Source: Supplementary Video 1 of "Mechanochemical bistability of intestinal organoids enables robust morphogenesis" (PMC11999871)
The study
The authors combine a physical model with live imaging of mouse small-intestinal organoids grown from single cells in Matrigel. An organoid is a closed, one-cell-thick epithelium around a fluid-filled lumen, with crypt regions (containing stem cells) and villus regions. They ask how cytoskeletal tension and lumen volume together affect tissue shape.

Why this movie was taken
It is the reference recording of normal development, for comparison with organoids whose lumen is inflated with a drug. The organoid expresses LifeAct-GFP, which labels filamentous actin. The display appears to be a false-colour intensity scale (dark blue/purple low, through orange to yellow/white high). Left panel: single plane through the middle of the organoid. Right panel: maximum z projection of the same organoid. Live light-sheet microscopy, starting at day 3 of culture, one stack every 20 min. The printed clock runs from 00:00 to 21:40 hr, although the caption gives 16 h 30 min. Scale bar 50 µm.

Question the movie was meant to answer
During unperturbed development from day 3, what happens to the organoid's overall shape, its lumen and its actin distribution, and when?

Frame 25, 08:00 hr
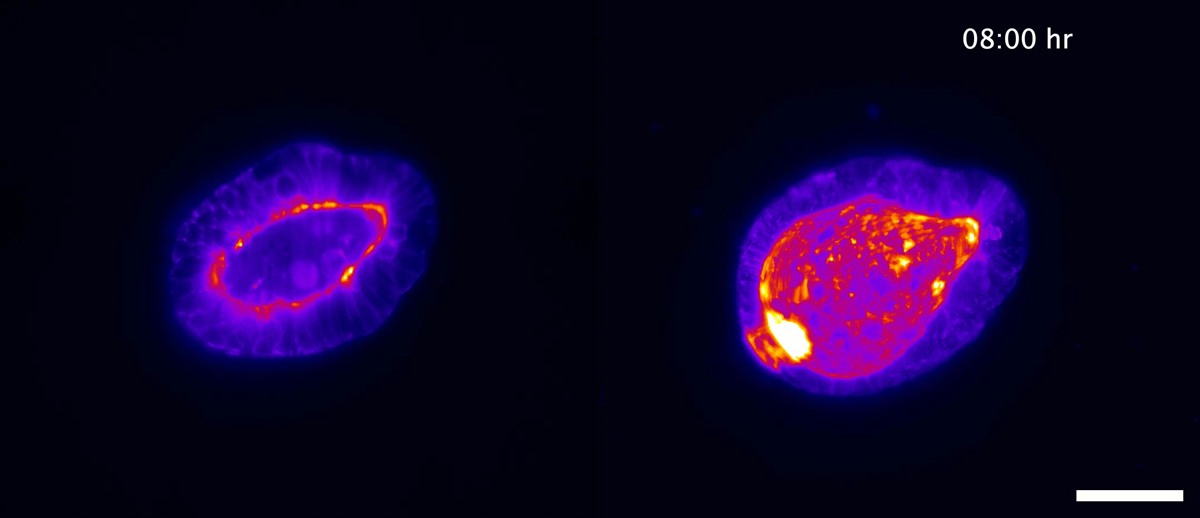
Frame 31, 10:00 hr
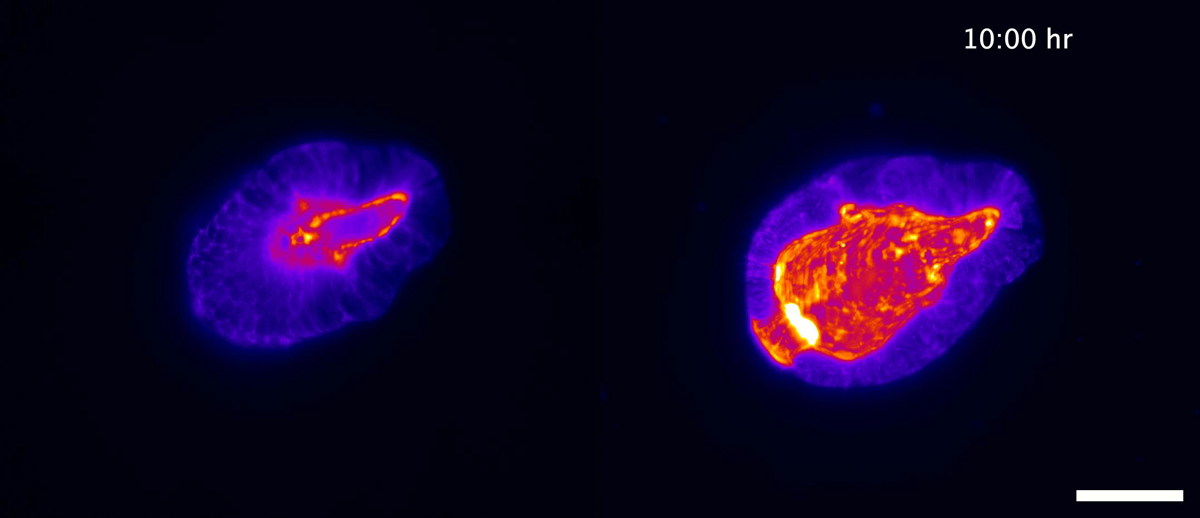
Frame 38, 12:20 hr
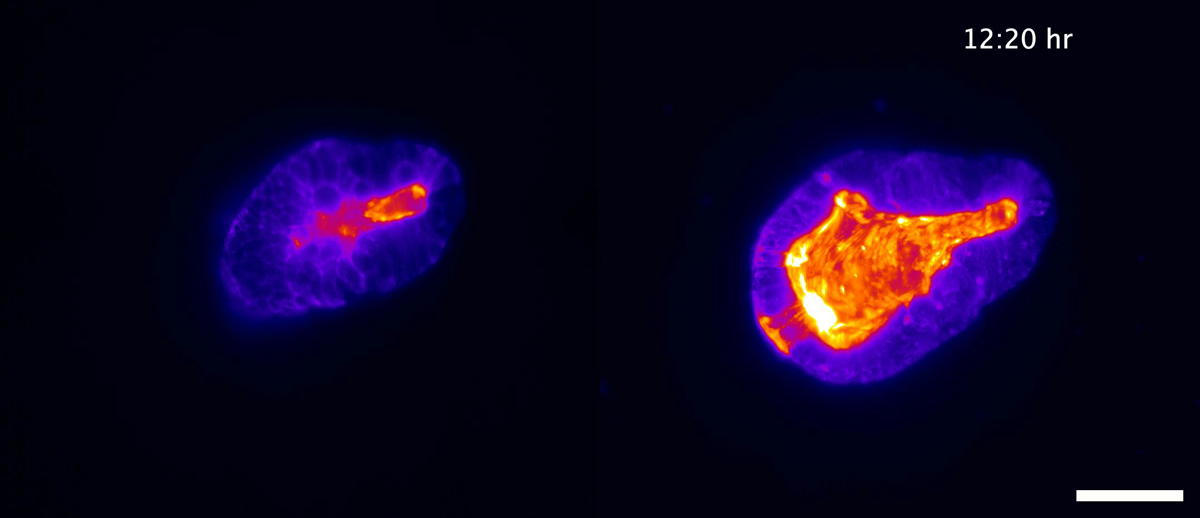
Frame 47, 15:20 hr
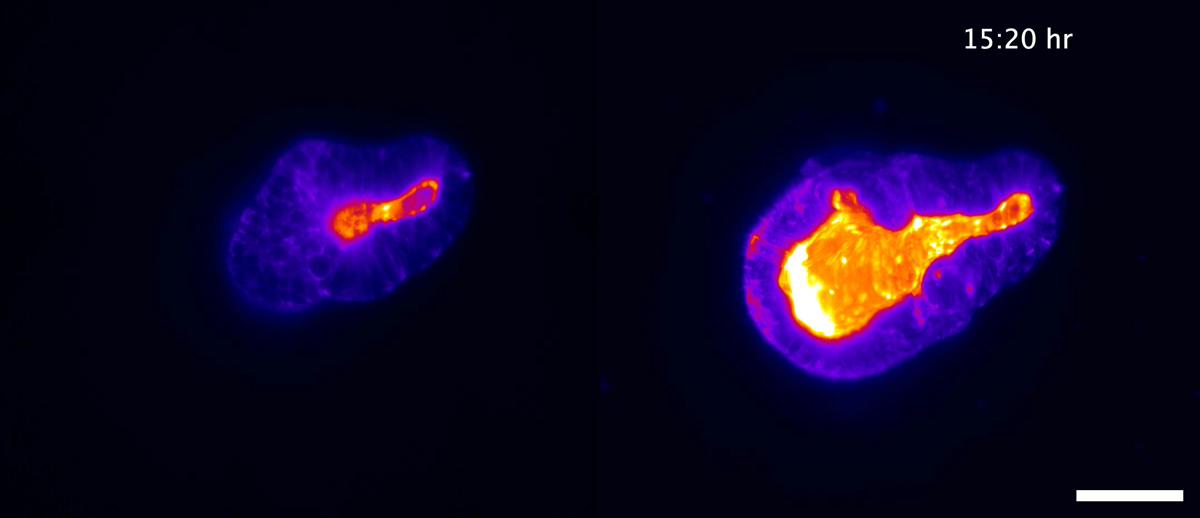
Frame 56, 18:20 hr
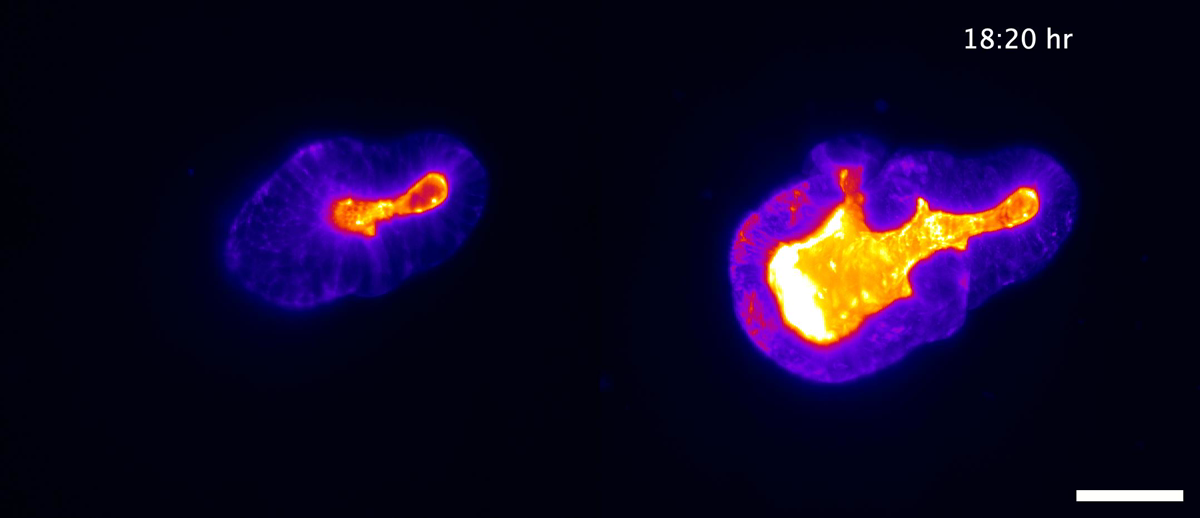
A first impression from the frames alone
A wall-spanning actin-rich column disappears within one 20 min interval while its apical signal briefly reaches nearly to the basal outline. Seen: at 11:40-13:00 the stretch links a bright apical patch to a separate bright basal plate. At 13:20 the plate and column are gone and the bright apical signal bulges outward almost to the basal edge. At 14:00 the wall is full thickness and the signal is a smooth crescent. Established: extruding cells usually keep the barrier closed because neighbours slide under them. Inference: the transient outward bulge suggests the lumen or a contracting column briefly occupied the wall's thickness, so detachment of a small group of cells may have thinned or nearly breached the wall before repair. Ordinary extrusion does not obviously predict this.

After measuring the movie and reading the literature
Abrupt loss of an actin-bright wall column
In one growing mouse gut organoid, a bright column of one or a few cells spanning the wall vanished between two frames 20 minutes apart, and in projection the wall there looked very thin before regaining its thickness over the next hour, which fits ordinary cell shedding although the shed cell was never seen.

What cannot be tested comes first. The z-stack, nuclei, membranes, death markers and a leak tracer are all missing, so cell exit, death and barrier state are inferred. The count is one event in one organoid, and no matched repeat is supplied.

The villus wall contains one conspicuously bright unit from the first frame. In the single plane (frames 1-22) it is a discrete wedge with its own apical, lateral and basal borders and brighter cytoplasm than its neighbours. It is one to three cells, rich in actin or simply in LifeAct-GFP. As the lumen shrinks and the wall thickens, it becomes the wall-spanning column the first reader noticed.

The event is real. At frame 40 (13:00) a bright basal plate caps the column; at frame 41 plate and column are gone. The lumen lining bulges about 10 um outward while the silhouette dents about 4 um inward. Projected wall thickness falls from 18.1 to 5.5 um, then recovers to 13.0, 15.3 and 17.5 um. The dip survives every threshold and centre tried, and the rest of the organoid stays still. Glare and projection may exaggerate it.

The likeliest cause, at about 65%, is ordinary apical extrusion: basal release, shortening, neighbours forming a thin floor and regaining height. Villus shedding with neighbours moving underneath and gaps sealed within 20 min is described, and in MDCK sheets basal sealing precedes apical closure. That order would leave a brief apical pit, so the claim that ordinary extrusion does not predict the bulge is too strong. Against this, no shed body is seen, the saturated bright area at the site does not shrink, and the lining moves outward in the one frame that catches the event. The cell collapsing into the crescent and staying is the main rival, at about 22%.

Detachment and wall thinning are supported; near-breach and repair are not shown. A dim band remains outside the pocket, and organoid area is steady. The lumen-bounded area first rises, then slips about 9% by frame 46, but a slow decline had begun earlier. Video 4 shows collapse after a hole in a swollen organoid, yet cut budded organoids do not lose volume, so a small leak would be missed.

It appears in 0 of 3 other movies, two of them sampled. Keyword searches of the paper and notes find no mention; Fig. 1b seems to show the bright cell without comment. It is best filed as one vivid case of a known kind.

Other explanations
(1) Same cell or cells stay: basal attachment and height are lost and the bright material joins the apical crescent. About 22%. For: saturated area persists and the crescent stays bright; no shed body. Against: the basal plate and lateral signal do not return through the end. Saturation prevents a decision. (2) Near-breach or brief leak. About 10%. For: projected wall down to 4-6 um; apical-bounded projected area later slips from 4017 um2 (frame 40) to 3929, 3701, 3647 (frames 44-46), about 9%. Against: a slow decline already ran before the event (4274 at frame 36 to 4002 at 39), the area first rises (4099 at 41, 4298 at 43), organoid area stays 10849-11123 um2 in frames 40-44, and a dim band remains outside the pocket. In Video 4 (1 of 1 visible hole) the hull falls from 96486 to 56759 px and the dark lumen from 69334 to 14073 px. That is a weak control: it was drug-swollen, and in the paper cut budded organoids do not lose lumen volume. (3) Projection or motion artefact. About 3%. Against: still neighbours, dent at the same place, stepwise recovery. Glare from the patch and maximum projection may still exaggerate the thinning. (4) Bright because of high transgene expression rather than more actin: the cytoplasm is brighter too, and Methods sort GFP-positive cells. This changes the label, not the event, and is untested.

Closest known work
Nearest: PMC4441880 (review, opened at passages): villus cell shedding, neighbours extending under the leaving cell, lateral F-actin and ZO-1 funnel, gaps sealed within 20 min. Same: cell loss with a short-lived gap and similar timing. Left as new: only the organoid setting, the large bright unit and the outward apical pit with a projected wall-thickness course. PMC7810754 (opened at passages): laser-killed MDCK cells, basal sealing within 30 min and before apical closure; same inferred order, different system and trigger. PMC9388485 (opened at passages; same laboratory, intestinal organoids): failed-division progeny stay in villus and about 46% are extruded versus about 5%; nuclear tracking, no actin or wall thickness in the passages read. PMC9708068 (search result only; not opened): crypt cell tracking in organoids. Searches 23-29, 34, 35 gave no paper with this exact sequence; only openly licensed PubMed Central was searched.

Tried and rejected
First thickness map: wrong polar centre, discarded, redone in a check. Apical jump into frame 33: threshold crossing as the lumen lining brightens past 110, not an event; for the same reason apical-bounded areas before frame 32 are unusable. Low thickness in frames 59-65 near 185-194 deg: reported, not examined, not claimed as a second event. Stripes in the bright patch not read as stress fibres: coarse z sampling of a tilted surface gives similar stripes (inference). Intensity budget rejected because of saturation. Rotation or drift rejected.

